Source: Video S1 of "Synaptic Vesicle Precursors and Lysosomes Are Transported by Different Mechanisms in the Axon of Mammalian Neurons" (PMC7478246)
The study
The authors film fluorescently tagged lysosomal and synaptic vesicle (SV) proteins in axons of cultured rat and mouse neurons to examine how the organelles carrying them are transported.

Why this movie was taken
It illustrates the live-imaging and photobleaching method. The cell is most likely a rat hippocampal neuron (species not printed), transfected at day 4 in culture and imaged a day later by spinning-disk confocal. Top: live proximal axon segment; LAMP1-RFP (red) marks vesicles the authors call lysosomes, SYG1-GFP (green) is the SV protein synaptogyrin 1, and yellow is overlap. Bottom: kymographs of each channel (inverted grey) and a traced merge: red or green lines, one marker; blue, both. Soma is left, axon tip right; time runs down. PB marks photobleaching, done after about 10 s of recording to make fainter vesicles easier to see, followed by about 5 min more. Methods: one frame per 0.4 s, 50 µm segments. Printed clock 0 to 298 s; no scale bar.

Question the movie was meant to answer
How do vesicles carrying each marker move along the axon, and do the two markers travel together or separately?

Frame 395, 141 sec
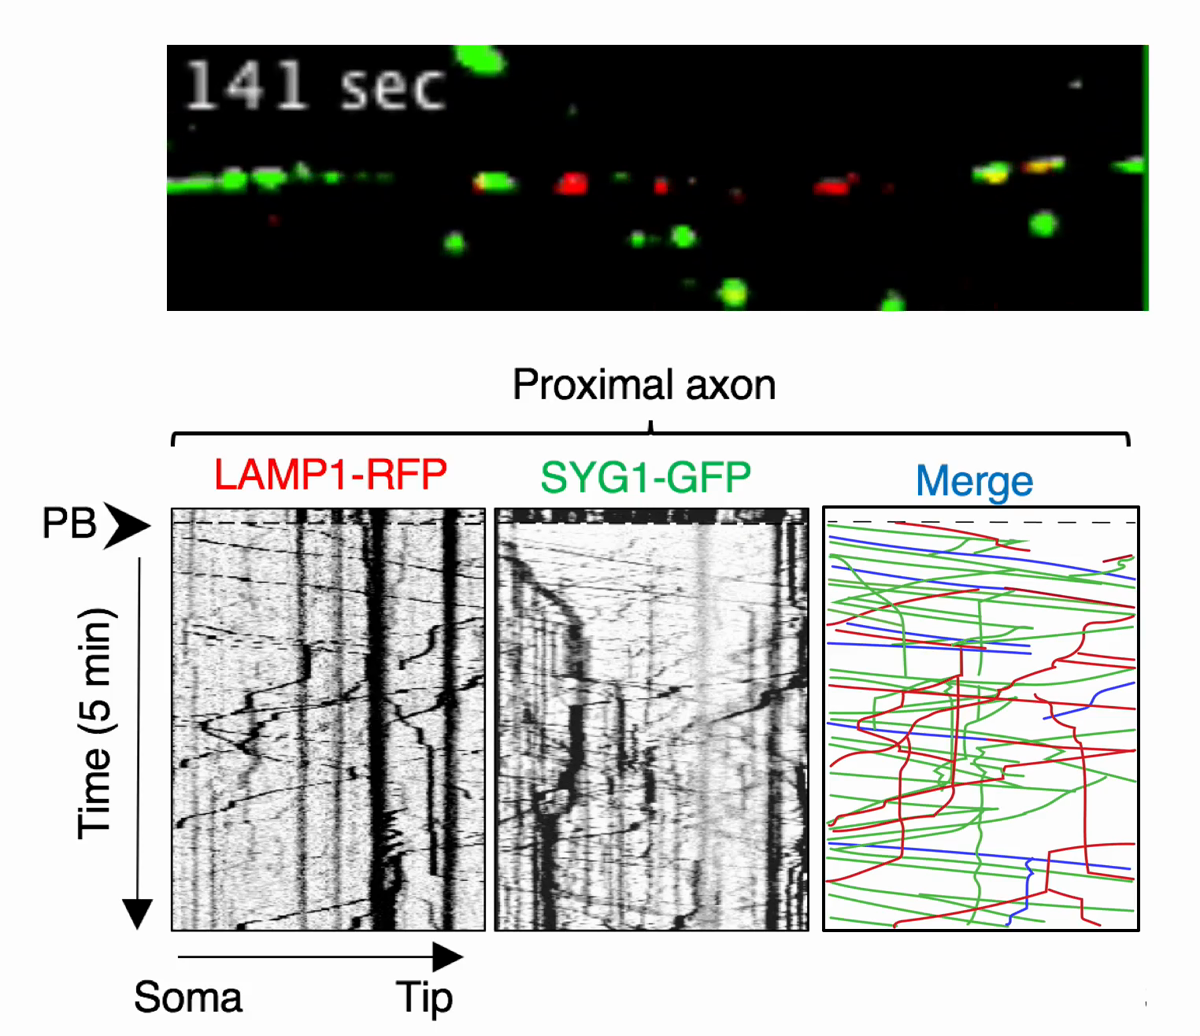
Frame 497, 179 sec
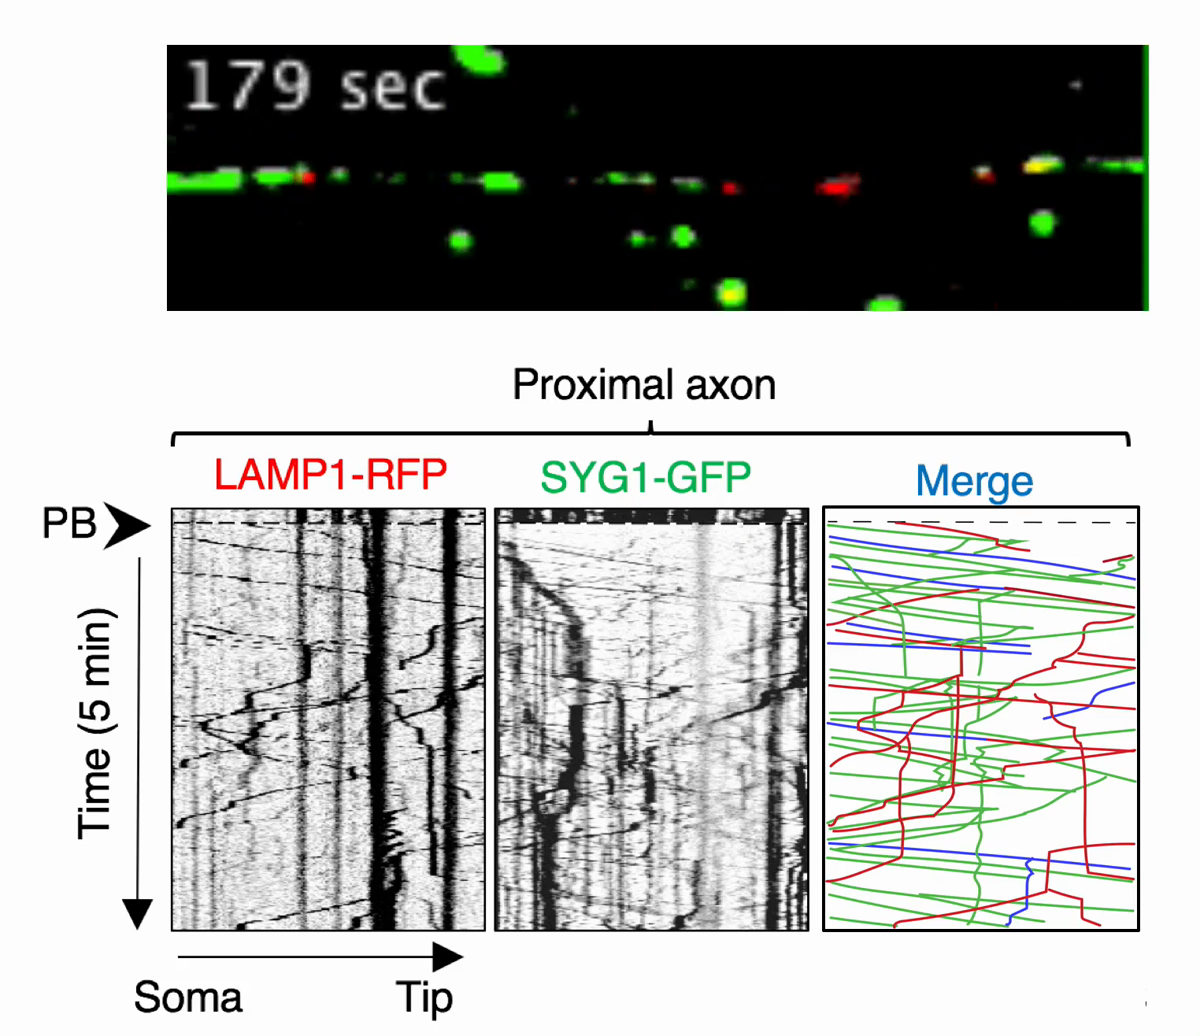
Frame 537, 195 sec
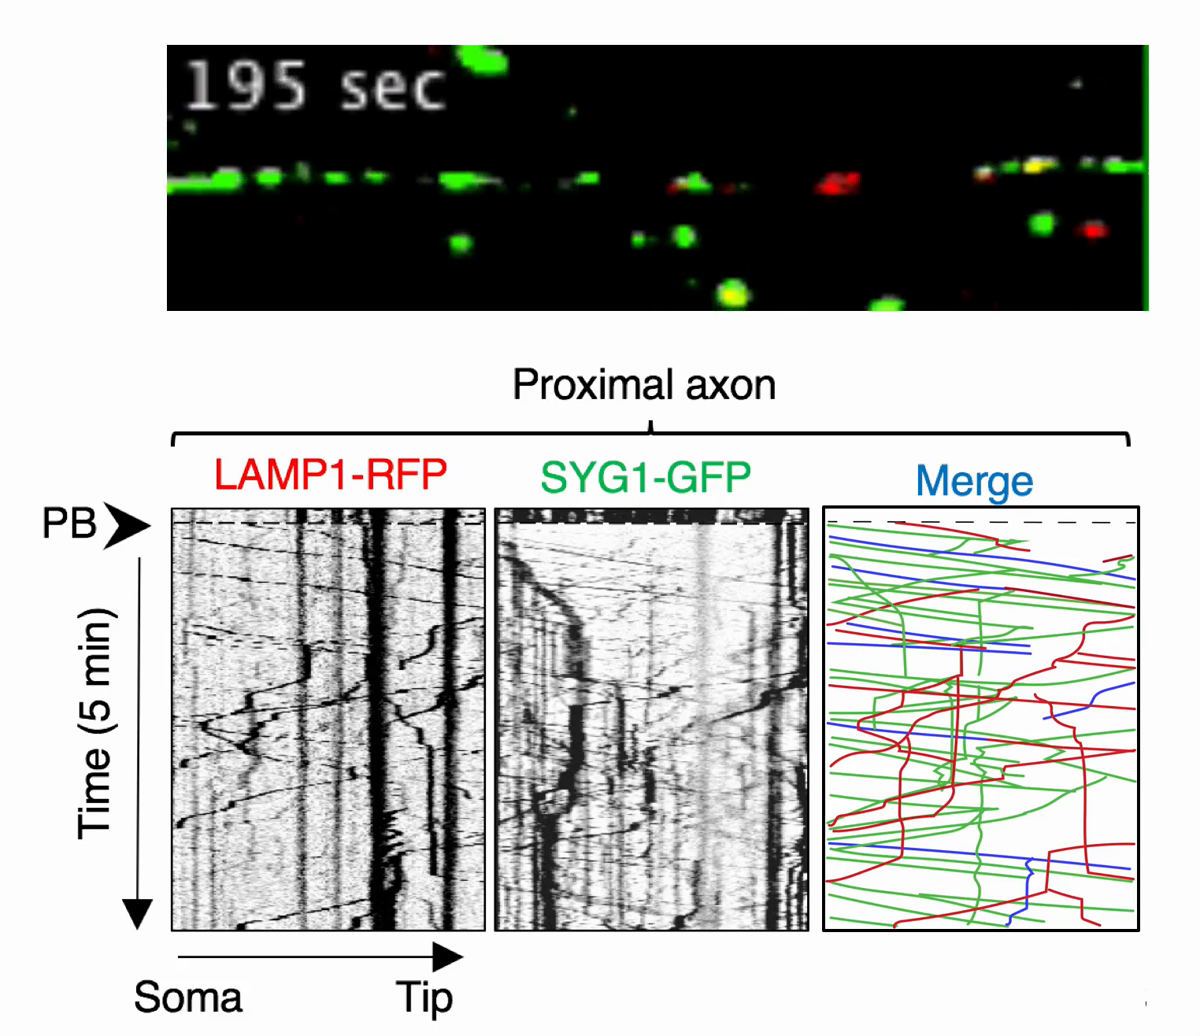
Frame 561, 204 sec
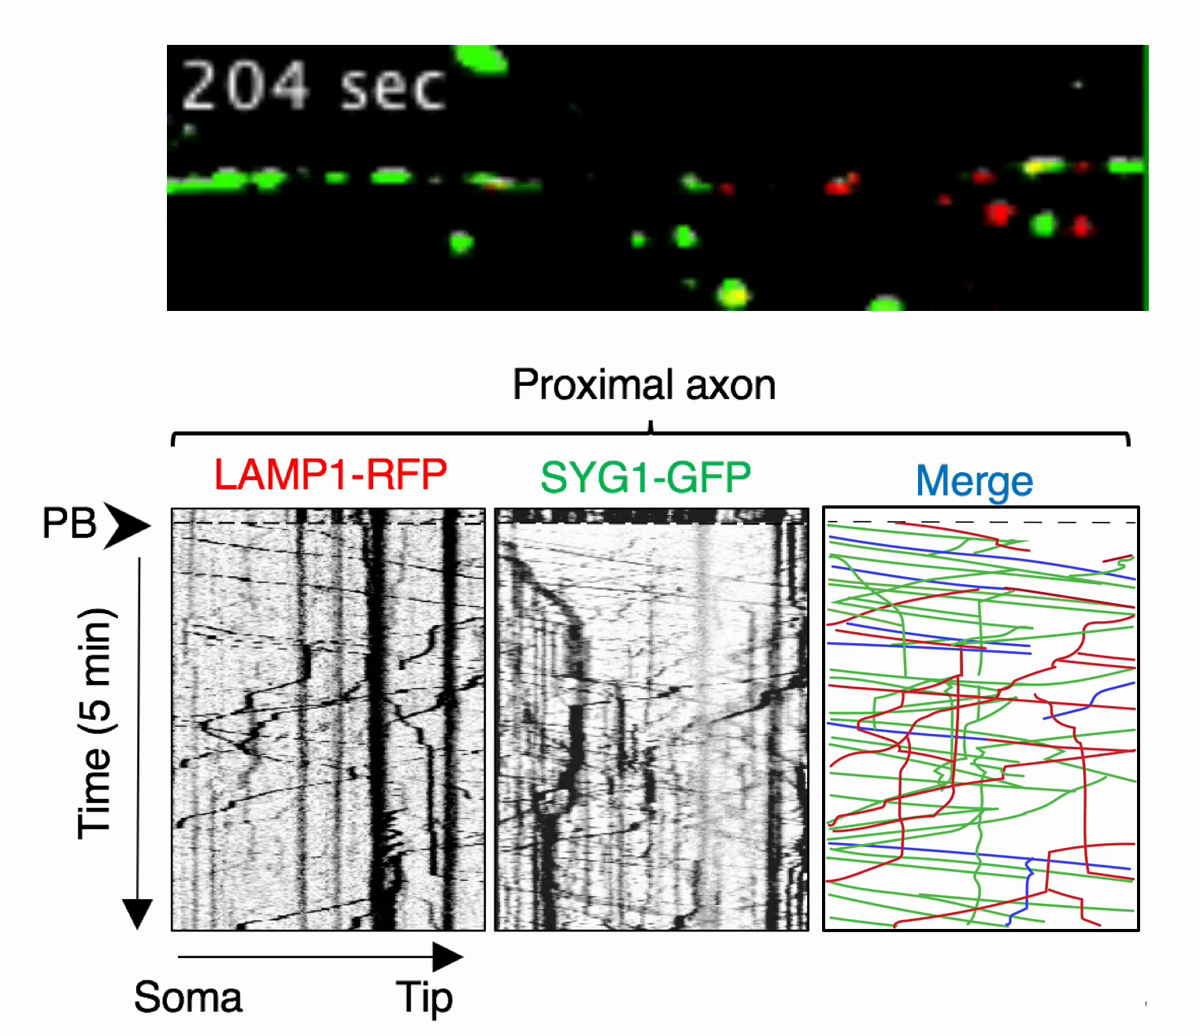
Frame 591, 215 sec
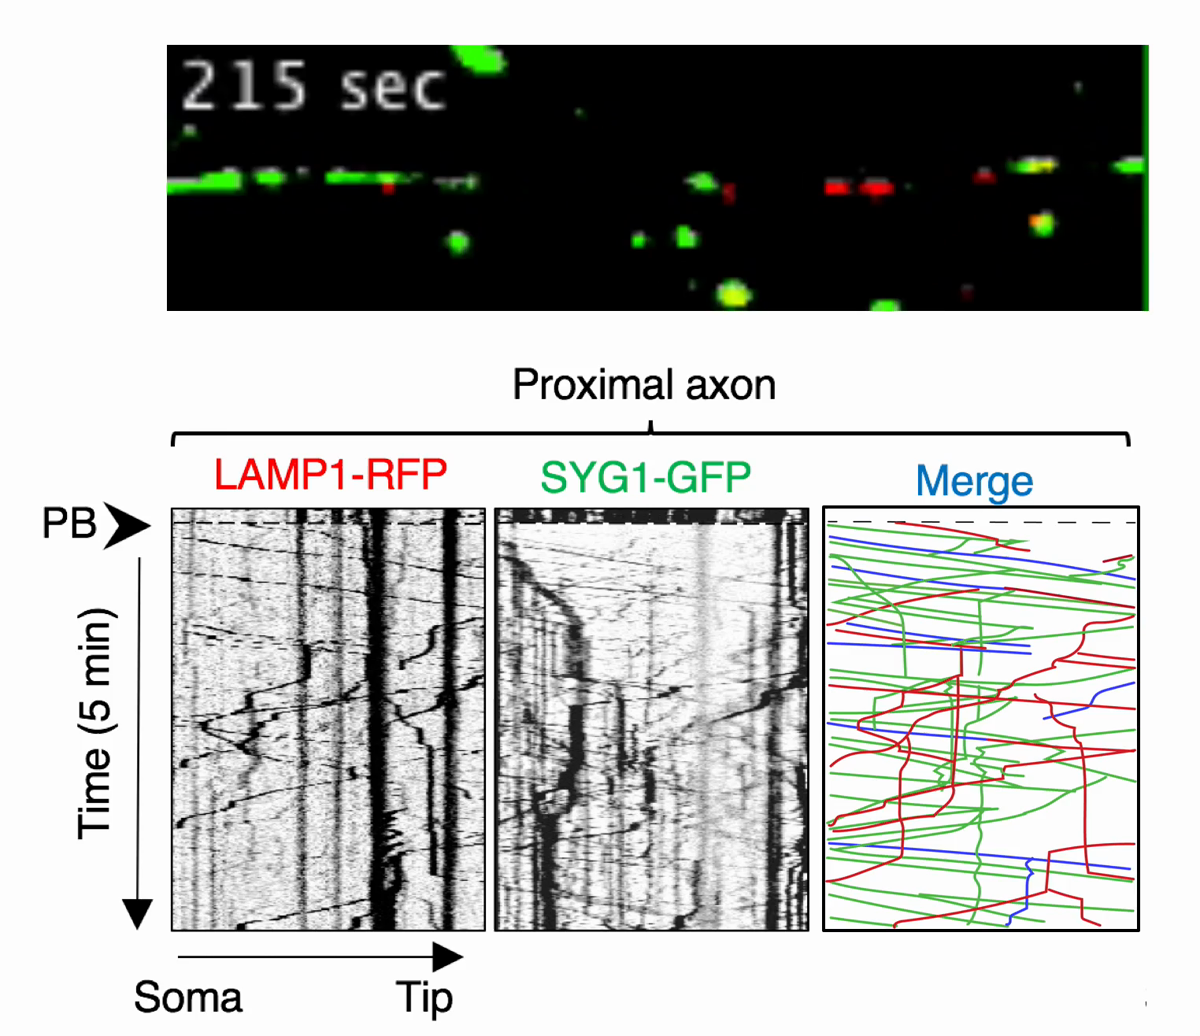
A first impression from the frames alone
Two joint LAMP1+SYG1 somaward moves: one shared membrane, or two tethered organelles with SYG1 in front?. Seen: LAMP1 and SYG1 leave the last swelling together at 139-147 s. At 289 s SYG1 lies at the soma-side front with LAMP1 just behind, and by 298 s they coincide in one spot clear of resident LAMP1. Inference: a leading marker that later coincides fits a leader towing a tethered partner, or two organelles that catch up, as well as it fits one mixed carrier. If the offset is real, the unit of co-transport could be a contact pair rather than a hybrid vesicle. Established caveat: sequential two-channel capture displaces a moving object by up to speed times the interval, about 0.4 µm at 1 µm/s and 0.4 s.

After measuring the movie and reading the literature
Two shared moves; green lead unresolved at departure
In one nerve fibre, two spots carrying both a lysosomal and a synaptic vesicle protein move towards the cell body; the green lead in one is the size expected from taking the colours 0.2 seconds apart, whereas the larger lead in the other is clear in only one displayed image and stays unexplained.

The tests that could decide between one mixed carrier and two touching organelles, simultaneous two-colour capture and electron microscopy, cannot be run on this movie. The one internal test of mechanism, whether the offset grows with speed inside event 1, did not support a timing explanation (n=9, rho -0.28, p 0.46). What follows is narrower than that.

Seen: in 2 of 2 events LAMP1 and SYG1 leave a swelling and travel somaward together. The first spot detaches at about 138-148 s and covers roughly 100 display pixels. The second leaves the main swelling's soma-side flank, both markers coincide from about 290 s, pause, and resume. The authors saw both: they are blue lines in Figure 1B and in the movie's merge. Retrograde blue lines also appear in Figures 5C and S1. The paper counts only anterograde co-movement.

The lead is a separate matter. Channels were exposed one after the other for 200 ms, so a moving spot should show the later colour ahead. In event 1 SYG1 leads by 2.5-3.3 pixels, about what delay plus static misregistration predicts. In event 2's pause there is no lead beyond static bias (7 images). Across the bleached stretch SYG1 is displaced forward in both directions: peaks at +1 pixel anterograde and -3 retrograde, still +1 and -2 without the two events (2.3% of resamples contrary). So a small forward shift of green is general in this recording, and is not special to these two spots. That red was exposed first is inferred.

Several measurements go the other way. Event 1 already showed -3.2 pixels while dwelling, though resident fluorescence contaminates that window. Frame 809 shows little lead. Most important, the lead the first reader singled out, frame 785, is 8-14 pixels, too large for the delay at its average speed. It rests on one unique image beside a bright swelling, with a red streak behind. A fast burst, blur, swelling glow, a drawn-out LAMP1 tubule or a trailing partner would each fit. Figure S5B, with lysosomal and SV peaks side by side in fixed axons, keeps a partner plausible.

So the first reader's doubt stands for event 2's departure and cannot be resolved. For event 1, no tethered pair is needed, but none closer than the resolution limit is excluded. Nearest known work is the source paper itself, then fly retrograde carriers with presynaptic or lysosomal marks. What is left as new is one ambiguous image, in one axon, with no second movie.

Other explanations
1) Contact pair with SYG1 in front (about 15-20% for event 2, 10% for event 1). For: frame 785; Fig. S5B shows CD63 and SYP1 peaks side by side in fixed axon, so adjacent organelles exist. Against: no resolvable offset in 7 of 7 paused images taken together; a pair closer than the resolution limit is not excluded.
2) LAMP1 tubule or fragment drawn from the main swelling behind a SYG1-rich carrier (about 15%, event 2 only). For: red streak at 785, gone by 789. Against: 1 image; motion blur during exposure looks the same.
3) Chance catch-up of independent organelles (about 7%, event 2). For: most vesicles here carry one marker. Against: markers then pause and restart together through 9 unique images; event 1 stays joined for about 10 s.
4) Bleed-through or video colour artefact producing the overlap (under 5%). For: colour is displaced from brightness (grey caps). Against: pure red and pure green objects coexist.
5) Fixed misregistration only (under 5%). It is real at about -0.6 to -1 px but does not reverse with direction.

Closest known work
Nearest: PMC7478246 (source, opened): the same two events drawn as vesicles with both markers. Left over: the offset and its link to sequential exposure, not discussed there.
PMC8025234 (opened): Drosophila motor axons, retrograde vesicles co-positive for Rab2 and BRP (93%) or Rab2 and the lysosomal protein Spinster (74%). Same kind: somaward vesicles of presynaptic and lysosomal character. Differs: organism, markers, no offset analysis.
PMC10527734 (review, opened): summarises Vukoja 2018 (85% of anterograde VGlut vesicles with Lamp1) against 5-25% in the source. Vukoja 2018 not opened.
PMC9718525 (opened): simultaneous two-colour imaging, virtually no overlap of moving NPY and LAMP1; the right acquisition, other cargo.
PMC9152131 (opened): axonal Hrs transport and SV protein degradation; related pathway only.
PMC6890474 (abstract opening only): RNA granules tethered to lysosomes; membraneless cargo.

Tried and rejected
Pooled offset-speed fit: slopes 0.008 (all) and 0.041 px per px/s (outliers removed), below the 0.2 expected. I set it aside because two added tracks (frames 572-614, 228-238) hopped between crowded spots, with offsets from -28 to +15 px, but it does not support the delay. Within event 1 alone there was no speed scaling. Event 1's own dwell was tried as a rest control; resident LAMP1 and SYG1 at the swelling contaminate it. Raw RGB centroids were backed by chroma-only unmixing because video colour is displaced. Second static dot contaminated at frames 601 and 701. First script ran out of memory. The LAMP1-GFP/LAMP1-RFP control exists only as a small printed kymograph, too coarse for this measurement. My first draft called the lead chiefly a timing artefact; that was too wide, since it fits event 1 and not frame 785.

